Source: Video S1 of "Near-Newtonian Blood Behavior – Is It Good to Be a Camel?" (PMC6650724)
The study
The authors compare the viscosity and elasticity of camel and horse blood by rheometry at different hematocrits and temperatures. They also watch camel red blood cells, which are flat and elliptic, flowing through microfluidic channels.

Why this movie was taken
It belongs to the microfluidic tests, which look at how individual camel red cells behave in flow. Cells at 1% packed cell volume in their own plasma are driven through a straight PDMS channel, about 12 µm wide and 10 µm high, by a pressure drop of 1000 mbar. The methods say blood for these tests came from bactrian camels. No stain or fluorescent marker is described; the images are greyscale, from an inverted microscope with a 60x objective and high-speed camera. One channel is shown, lying horizontally. The stated recording rate at this pressure is 800 frames per second (about 1.25 ms apart, if no frames were dropped). No clock or scale bar is printed. Whether this is the channel entrance or 10 mm further in is not stated.

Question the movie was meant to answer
How are the red cells arranged relative to one another as they flow, and does any grouping change over time?

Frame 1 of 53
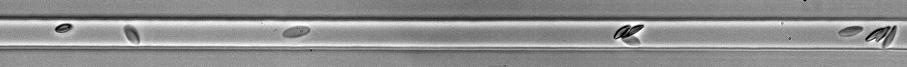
The system is a dilute stream of bactrian camel red cells carried in their own plasma through a channel barely wider than one cell is long. Each cell is a flat, elliptic, nucleus-free disc packed with haemoglobin, which, with refraction at the cell edge, probably gives most of the contrast here. In other work, camelid red cells have an unusually protein-rich, stiff membrane and skeleton. They deform little under shear, whereas human discocytes readily bend into parachutes or slippers, and they show little of the rouleaux stacking seen in horse blood. Pressure-driven flow is fastest mid-channel and slows toward the walls, so a stiff off-centre disc should feel a torque and turn, while neighbours disturb each other's flow. The experiment asks whether such cells travel alone or in groups, and whether groups last.

At this moment both arrangements coexist. Three well-separated single cells occupy one end, two lying obliquely along the channel and one tilted steeply across it. Farther along, about three cells overlap in a compact cluster, and another tight group has a single cell beside it. All keep elliptic outlines, with no obvious parachutes. One frame cannot reveal flow direction, or whether grouped cells adhere, are hydrodynamically coupled, or merely overlap at different depths.

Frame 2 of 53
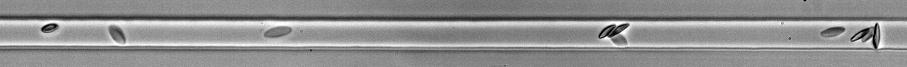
The plasma stream is carrying every cell toward the end where the three singles lie, so those singles lead and the tight group trails. Speeds differ: the third single advances more than the two ahead of it and begins closing that gap, while the middle cluster falls slightly behind it. This fits the parabolic profile, with each cell probably drifting at the speed of its own depth and distance from the wall.

The clearest change is in the trailing group, where the rearmost cell swings from steeply tilted to almost straight across the channel. Its lower tip stays next to the wall while its upper half moves downstream, as expected if slow near-wall plasma holds one end back. It now appears as a narrow, straight lens, probably nearer edge-on, without obvious bending, consistent with a stiff disc turning as a unit. The cells just ahead of it remain close. Both groups persist, but so short an interval cannot separate adhesion from similar speeds.

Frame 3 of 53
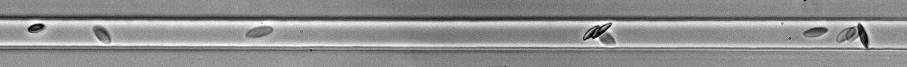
The middle group is not moving as one body. Its two slender, dark-edged cells travel as a near-parallel pair, and both tilt slightly more steeply across the channel. The broad, pale cell beneath them, next to the wall, covers only about two-thirds of their distance and slips back. Slower near-wall plasma probably holds it back, so its overlap with the pair looks more like a passing encounter than adhesion. The pair could be held together by hydrodynamic coupling or simply by similar positions in the flow.

In the trailing group, the rearmost cell keeps rotating in the same sense, past upright, so its upper end now leads and its lower end trails near the wall. It stays straight, as a stiff disc would. Just ahead, a dark profile becomes paler, overlapping outlines, probably two cells turning more face-on or shifting in depth. The single cell in front outruns them and their gap widens, while the third leading single keeps gaining on the cell ahead.

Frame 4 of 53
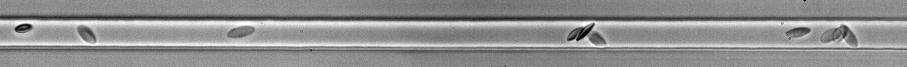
The trailing group is rearranging as its rearmost cell keeps turning. That cell's upper end moves downstream almost twice as far as its lower tip, which stays beside the wall in slow plasma, so the long axis leans further along the channel. The narrow, dark lens also becomes broader and paler, so the disc is probably rolling about its long axis to show more of its face. Its outline stays a smooth ellipse, so this looks like rigid rotation rather than bending. Its upper end now crosses the cell ahead, and the overlap darkens with both outlines still traceable, suggesting two cells stacked at different depths.

The middle group supports the passing-encounter reading: its pale near-wall cell again covers only about two-thirds of the slender pair's distance and now barely touches the pair's trailing edge, lying at a steep angle to it. The pair keeps its spacing and nearly its tilt, so it remains the better candidate for hydrodynamic coupling, though equal drift speeds would look the same.

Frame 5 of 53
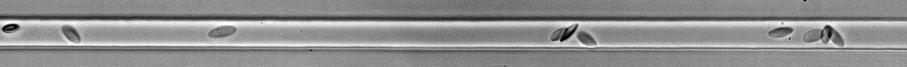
The middle group breaks up, as unequal drift speeds predicted. The pale near-wall cell again covers only about two-thirds of the slender pair's distance and now lies behind them with clear plasma between. It leaves without visible stretching or a tether, which argues against strong adhesion and supports a passing encounter in slower near-wall flow.

The pair keeps its spacing and its tilt of roughly 45 degrees, but its discs are rolling separately. The leading disc, a slender dark-edged lens a few frames ago, is opening into a broad grey face, while the rear disc stays a narrow, dark lens with only a thin pale strip showing. The two cells therefore keep pace without being locked into one rigid body. Weak contact, hydrodynamic coupling or matched speeds all still fit.

The trailing group is also loosening lengthwise: its leading cell advances more than the rearmost, near-wall cell. Between them, a narrow, dark, upright profile appears, either a middle disc turning edge-on or denser overlap of two cells. The third leading single still gains slightly on the cell ahead.

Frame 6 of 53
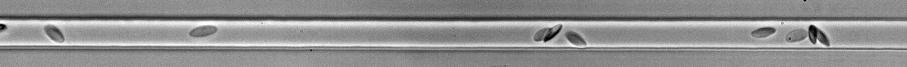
The trailing group is sorting itself by drift speed. Its leading cell pulls away from the disc behind it, and the outlines that overlapped are now barely separated. Meanwhile the rearmost cell gains slightly on that middle disc, so the trio is becoming one single cell plus a close pair. This settles the doubt from the last note: the upright profile was a distinct middle disc, now seen as a complete dark-edged lens.

The middle disc has swung past upright, its upper end now leading, in the same sense the rearmost cell turned a few frames ago. Both probably feel the same shear, with their lower ends in slower near-wall plasma. Their upper ends overlap darkly while their lower tips stay apart, so they pivot separately rather than lying face to face like a rouleau. Both look narrower, probably rolling edge-on without bending.

In the middle group, the pair keeps its spacing while the near-wall cell falls further behind.

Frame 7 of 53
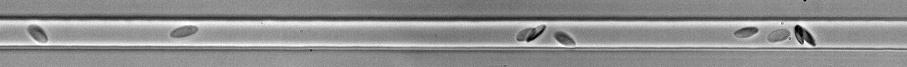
The two rear cells of the trailing group are becoming a tighter pair, while the cell ahead leaves them behind by moving roughly a quarter farther. In the middle disc, the upper end again outruns the lower tip, so its long axis leans further downstream and approaches the rear cell's tilt. The rear cell's tip gains on the middle disc's tip, narrowing the notch between them. Similar shear could align two stiff discs this way without adhesion, although weak contact remains possible. The rear cell also darkens across much of its face, probably because it is rolling toward edge-on; both outlines stay smooth and unbent.

The departing cell passes a small dark dot that stays fixed in the channel, so the dot is not a nucleus or inclusion.

In the middle group, the slender pair stays together as the near-wall cell drops farther back. Ahead, the foremost single has left the view, and the third still gains slightly on the second.

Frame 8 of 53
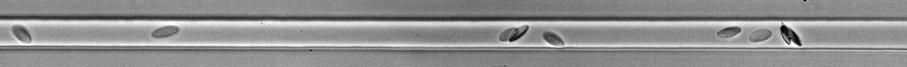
The rear two discs of the trailing group now travel as a close, nearly parallel pair, and their turning has slowed. The middle disc's upper end barely outruns its lower tip, while the rear cell's tip creeps forward and narrows the notch. In theory, a stiff disc in shear turns fastest when broadside and slows as it aligns with the flow. Here, the neighbour and the walls probably slow it too. Drift or weak contact could explain the closing. The dark spot within the middle disc is the fixed dot it is crossing, not an inclusion or added overlap.

The pair covers only about three-quarters of the distance of the cell that left it, so that gap widens. Both discs span much of the channel and probably sample slow plasma near the walls, while the departing cell lies more lengthwise and slightly outpaces the single ahead. Farther downstream, the slender pair holds together, its former near-wall neighbour still lags, and the third single keeps gaining.

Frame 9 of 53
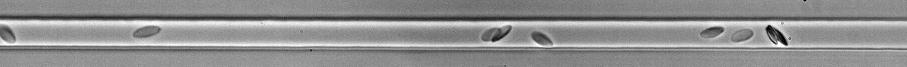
The rear pair is settling into a slowly changing, near-parallel arrangement. In each disc the upper end outruns the lower tip only slightly, so both lean a little further along the flow, and the rear cell's tip creeps closer to its neighbour's. A faint light seam now runs between their upper halves, where the overlap was solidly dark. This suggests two smooth discs still changing depth or roll relative to each other, rather than a fused stack. The dark spot stays behind as the pair moves on, confirming that it is fixed to the channel. Weak contact and hydrodynamic coupling both still fit.

The former near-wall neighbour remains the slowest cell, covering about two-thirds of the distance of the two singles behind it, while the second of those singles gains slightly on the first. Both are therefore gaining on the near-wall cell, so the drift differences that broke up one group could bring another together, though the gap is still wide. The slender pair stays intact, while the third single continues closing on the second, now leaving view.

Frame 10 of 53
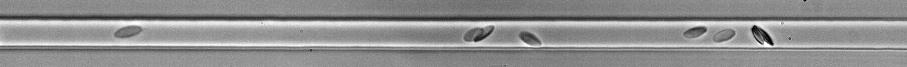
The rear pair is now holding its arrangement. Both upper ends still gain slightly on the lower tips, but the notch between the tips barely changes, so the closing has almost stalled. The pale seam is more continuous, and the rear disc looks greyer beside it and darker along its outer edge. This disc is probably rolling slightly about its long axis while both keep their tilt, so neither is bending and they are not locked face to face. Hydrodynamic coupling or weak contact could maintain this spacing. The pair still covers a little under four-fifths of the distance of the cell that left it, so it keeps falling behind at a nearly steady rate.

The former near-wall neighbour remains slowest, at about two-thirds of the following singles' distance, so they keep closing on it. The slender pair moves on intact, nearly matching the third single, now the foremost cell in view.

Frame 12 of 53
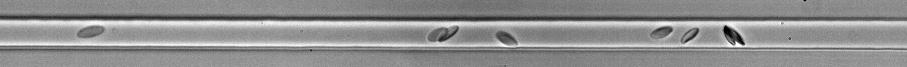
The single cell that left the trailing group is starting to tumble. It rolls from a broad, pale face into a narrow, dark-edged lens, while its trailing upper end moves farther than its leading lower end, so its long axis stands more steeply across the channel. This is the same sense of rotation that carried the two discs behind it past upright, consistent with slower plasma near the lower wall. It turns without touching a neighbour and keeps a smooth outline, so shear alone can probably reorient a stiff disc.

The rear pair keeps its tilt and the notch between its tips, but the pale seam darkens over much of the upper overlap. The two discs are therefore still probably rolling or changing depth slightly within a stable arrangement. The pair lags at about four-fifths of the turning cell's speed.

Downstream, the slender pair stays together with little change, its leading disc showing a broad grey face and its rear disc a paler strip inside a dark rim. The former near-wall neighbour remains slowest, and the singles behind continue closing on it.

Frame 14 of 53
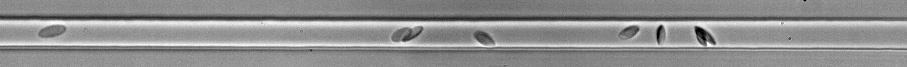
The single cell that left the trailing group completes its swing to upright. Its upper end overtakes the lower one, and the disc becomes a narrow, straight lens spanning much of the channel's width. It stays unbent and touches no neighbour, which strengthens the case that a stiff disc can turn in shear without being pushed by another cell.

Reorienting seems to cost it speed. It now covers about the same distance as the rear pair, so the gap behind it stops widening, while the single ahead, still lying obliquely, begins to pull away. Standing upright probably puts both ends in slower plasma near the walls. Grouping may therefore depend partly on where each cell is in its tumble, as well as on its position in the flow.

The rear pair keeps its tilt, dark overlap and open notch. Farther downstream the slender pair also persists, while its former near-wall neighbour remains slowest, at about two-thirds of that pair's distance, and the following single still gains on it.

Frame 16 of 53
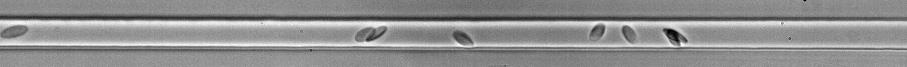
The tumble is followed by a second one, without contact. The disc that had reached upright keeps turning in the same sense: its upper end now leads, and the narrow lens opens into a broader, paler face, so it is probably rolling as it swings. The single ahead begins to turn the same way, its trailing upper end gaining on its lower end until it stands steeply across the channel. It rides slightly on the other side of mid-channel, though, so shear near the lower wall cannot explain both turns. Its outline also shortens by about a fifth, so its long axis is probably tipping into the depth of the channel as well.

These two now cover nearly the same distance, so the gap that had begun to open between them holds. The upright disc's slowing therefore looks brief, fitting a speed that varies with phase of the tumble. The rear pair again falls slightly behind them. Its discs no longer turn together: the rear disc leans further along the flow and lifts its trailing tip off the wall, while the middle disc's tip stays low beside the wall, so the notch between them opens.

The slender pair remains close. The former near-wall neighbour is still slowest, and the singles are closing on it.

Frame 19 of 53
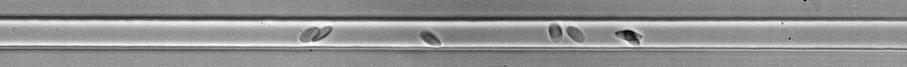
A new pair is assembling because the tumbling singles are out of phase. The single ahead swings through upright and covers only about four-fifths of the distance of the disc behind it, which has already passed upright, leans further along the flow and shows a broad face. Clear plasma between them shrinks to a narrow gap, so the spacing that seemed to hold in the last note was only momentary. The slower disc's outline becomes almost round, about a third shorter than when it lay lengthwise, so it is probably turning partly end-on in depth. Speed again varies with tumble phase: a disc standing across the flow probably drags its ends through slower plasma near the walls, floor or roof. No contact is visible, so attraction is not needed to explain the approach.

The rear pair is changing order. The rear disc turns almost lengthwise and slides forward across the middle disc, so its front end now juts ahead while its tail has nearly drawn level with the other's tail, which stays low beside the wall. Both outlines can be followed through the dark overlap, so the discs are probably passing at different depths. The pair falls behind the faster single while gaining slightly on the upright one.

The slender pair stays together, and the near-wall cell remains slowest.

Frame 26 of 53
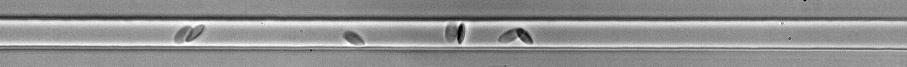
The two tumbling singles finish their approach and become an upright pair. The follower reaches the disc ahead, their edges overlap, and from then on both cover nearly equal distances, so their closing has almost stopped. The follower's turn reverses: its upper end had been leading, but its lower end now catches up until it stands upright and appears as a narrow, dark lens, probably rolled edge-on. The leader stays upright with a pale face. The follower has also drifted up to mid-channel, where shear is weak and changes sign, so its reversal could come from that shift, from squeezed plasma or contact with its neighbour, or from both.

The rear pair swaps order. The former rear disc, turned through lengthwise, slides past the middle disc and becomes the front one, with its front tip pointing toward the lower wall. The overtaken disc still has its upper end forward and now trails. They form a roof shape overlapping only at the top, so their earlier steady alignment was temporary, and the overtaking shows no sign that they were stuck together.

The slender pair persists. The near-wall cell covers about 60% of its distance, and both groups behind are gaining on it.

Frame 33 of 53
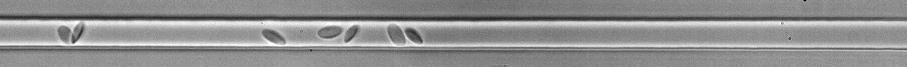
Grouping is proving dynamic, with partners turning independently. The upright pair comes apart: both discs swing so that their lower ends lead, and the front disc goes on to lie nearly lengthwise, speeds up from about four-fifths of its lengthwise pace and opens a plasma gap. Both now ride at or slightly above mid-channel, where slower plasma toward the upper wall would turn them this way, so contact did not lock them together.

In the rear pair, the front disc swings through upright until its upper end leads, while its partner barely turns. The roof becomes a near-parallel pair again, now with a thin seam of plasma between the discs, so the two stay close without rotating together. Even the slender pair loses its alignment, as its leader passes upright and the discs form a V, yet they still move at matched speeds.

The near-wall cell finally leaves its slow track. It turns briefly edge-on and steeper, with its trailing tip against the lower wall, and its speed drops by about half for one frame. It then lifts toward mid-channel and runs roughly 45% faster than before. Wall contact could have levered it off, though the movie shows no force. By the end only the front disc of the former upright pair still clearly gains on it.

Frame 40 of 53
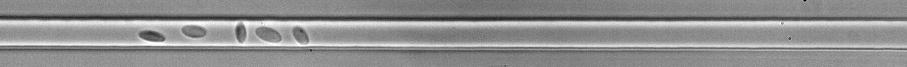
The two following pairs are dissolving into a loose file of five single discs, as steep discs lag and lengthwise ones run ahead. The rear pair, together since the start of the movie despite swapping order, separates: its front disc swings toward lengthwise and runs ahead, while its partner steepens and lags, nearly doubling the spacing between their centres and opening clear plasma. No tether or stretching appears, which argues against strong adhesion.

The same happens ahead. The lengthwise disc of the former upright pair is fastest, while the one it left turns back through upright, briefly edge-on and dark, and becomes slowest. The rear pair's front disc is now closing on this slow disc, so a partner exchange may be starting.

The former near-wall cell, now nearly lengthwise and closer to mid-channel, covers about nine-tenths of the fastest disc's distance and outruns both steep ones. Its new position and its new angle probably both contribute. The slender pair leaves the view still close, though a thin plasma seam has opened between its discs.

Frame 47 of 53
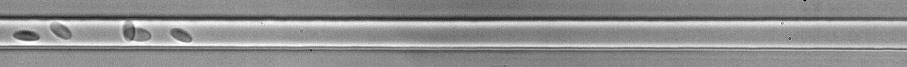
The partner exchange completes: the former rear pair's front disc catches the slow upright disc and slides across it, making a new pair out of cells from two earlier pairs. All three cells of the original trailing trio are now neighbours again in reversed order, since this disc began as the rearmost and the upright one as the leader. Its lengthwise body covers 15-20% more distance than the upright one, and it keeps advancing after their edges meet. Both outlines remain traceable through the dark overlap, so the discs are probably passing at different depths, not colliding and bending. The upright disc hardly turns but changes to a paler, broader face, probably rolling about its long axis.

The abandoned partner leans further along the flow and speeds up slightly, supporting the link between orientation and speed. The fastest disc, near the upper side of mid-channel, steepens to an oblique tilt and loses only about 5% of its speed, so it still gains on the lengthwise former near-wall cell ahead. Its trailing lower end is catching up, the turn expected where shear is reversed. Cross-channel position therefore probably matters as well as angle. Grouping continues, but membership changes.

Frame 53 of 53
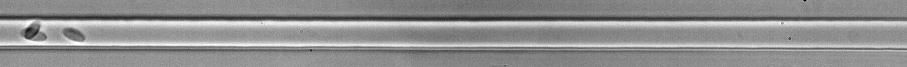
The new pair keeps rearranging rather than locking together. The lengthwise disc, about 7% faster, slides farther across the upright one until its front edge begins to show beyond it. The upright disc now swings so that its lower end leads and its upper end trails near the upper wall. Slow plasma there would produce this turn, but the faster disc crossing its lower half could also be dragging that end forward. Both outlines remain smooth and traceable through the dark overlap, so passing at different depths with little bending still fits best.

The abandoned partner keeps its oblique lean and moves about 10% farther than the upright disc, so it is closing on its former group. Ahead, the disc on the upper side steepens almost to upright before leaving the view, behind the former near-wall cell. It slows by about 7% as it does so, again linking a steep stance to lower speed.

Across the movie, grouping recurs but membership, order and alignment usually change; only the slender pair stayed close until it left. No stable rouleau forms, although weak contact cannot be excluded.

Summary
Plasma carries stiff, elliptic red cells along a channel little wider than a cell is long, and each disc drifts and turns with its local flow. Times assume 800 frames per second with none dropped. At 0 ms, ten cells are in view: three singles, a cluster of three and a trailing set of four. By about 5 ms, a slow near-wall disc drops out of the cluster, leaving a slender pair. By 7.5 ms, the trailing set has left two discs as a close pair. From about 14 to 22 ms, two singles swing through upright one after the other, each losing roughly 15–20% of its speed. They overlap by about 27 ms and are parting by 35 ms. Meanwhile the rear pair swaps order: from about 16 to 31 ms its rear disc turns lengthwise and slides past its partner. The pair forms a roof, realigns, then separates by 49 ms. At 35–40 ms the near-wall disc turns edge-on, almost stalls, lifts toward mid-channel and speeds up by about 45%. The disc that overtook its partner reaches a slow upright disc by about 54 ms and is still crossing it at 65 ms. Outlines stay smooth, without obvious bending. Unequal drift, probably set by orientation and cross-channel position, explains most regrouping, though neighbours may also perturb each other.

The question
The movie answers this partly. The cells travel as a loose, irregular file of singles and close or overlapping pairs, with mixed tilts and no regular spacing or long stack. Grouping does change: a cluster loses a member (frames 1–6), a pair tightens (6–10) and swaps order (14–26), singles pair up (19–26) and part (27–33), and partners exchange (40–53). Only the slender pair stays together until it leaves the view, over frames 36–38, and even its alignment varies. One short passage of ten cells cannot show whether grouping increases along the channel, especially with its position unknown. Overlap at different depths also cannot be distinguished from contact, so weak adhesion remains possible.

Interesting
First, discs probably slow when upright and speed up when lengthwise, so tumbling itself could make and break groups. I am moderately sure: the pattern recurs (frames 12–19, 27–40, 47–49), and angle together with cross-channel position accounts for about 80% of the speed differences among isolated cells here. The two factors change together in some cells, such as the near-wall disc, so tracking angle, speed and lateral position in many isolated cells would test it.

Second, the turning sense only partly follows cross-channel position. Discs low in the channel turn upper end forward, and discs on the upper side often turn the other way, as opposite shear predicts. Yet one disc turned both ways while staying slightly above mid-channel (frames 14–19 against 27–49), and another turned upper end forward there (36–43). The first became almost round in outline, so rotation in depth probably contributes. This fits nearly rigid rotation in three dimensions, with low certainty because neighbours interfere and depth is unseen. Two-view imaging of single cells, with membrane-bound beads to detect tank-treading, and horse or chemically stiffened cells for comparison, could test it.

Third, the slender pair outlasts large changes in its discs' angles, while other pairs overtake or separate without visible tethers. It could be hydrodynamically coupled, weakly adherent or simply speed-matched; I cannot choose. Pair lifetimes in plasma, protein-free buffer and dextran, compared with simulations of non-adhesive discs, would separate these.

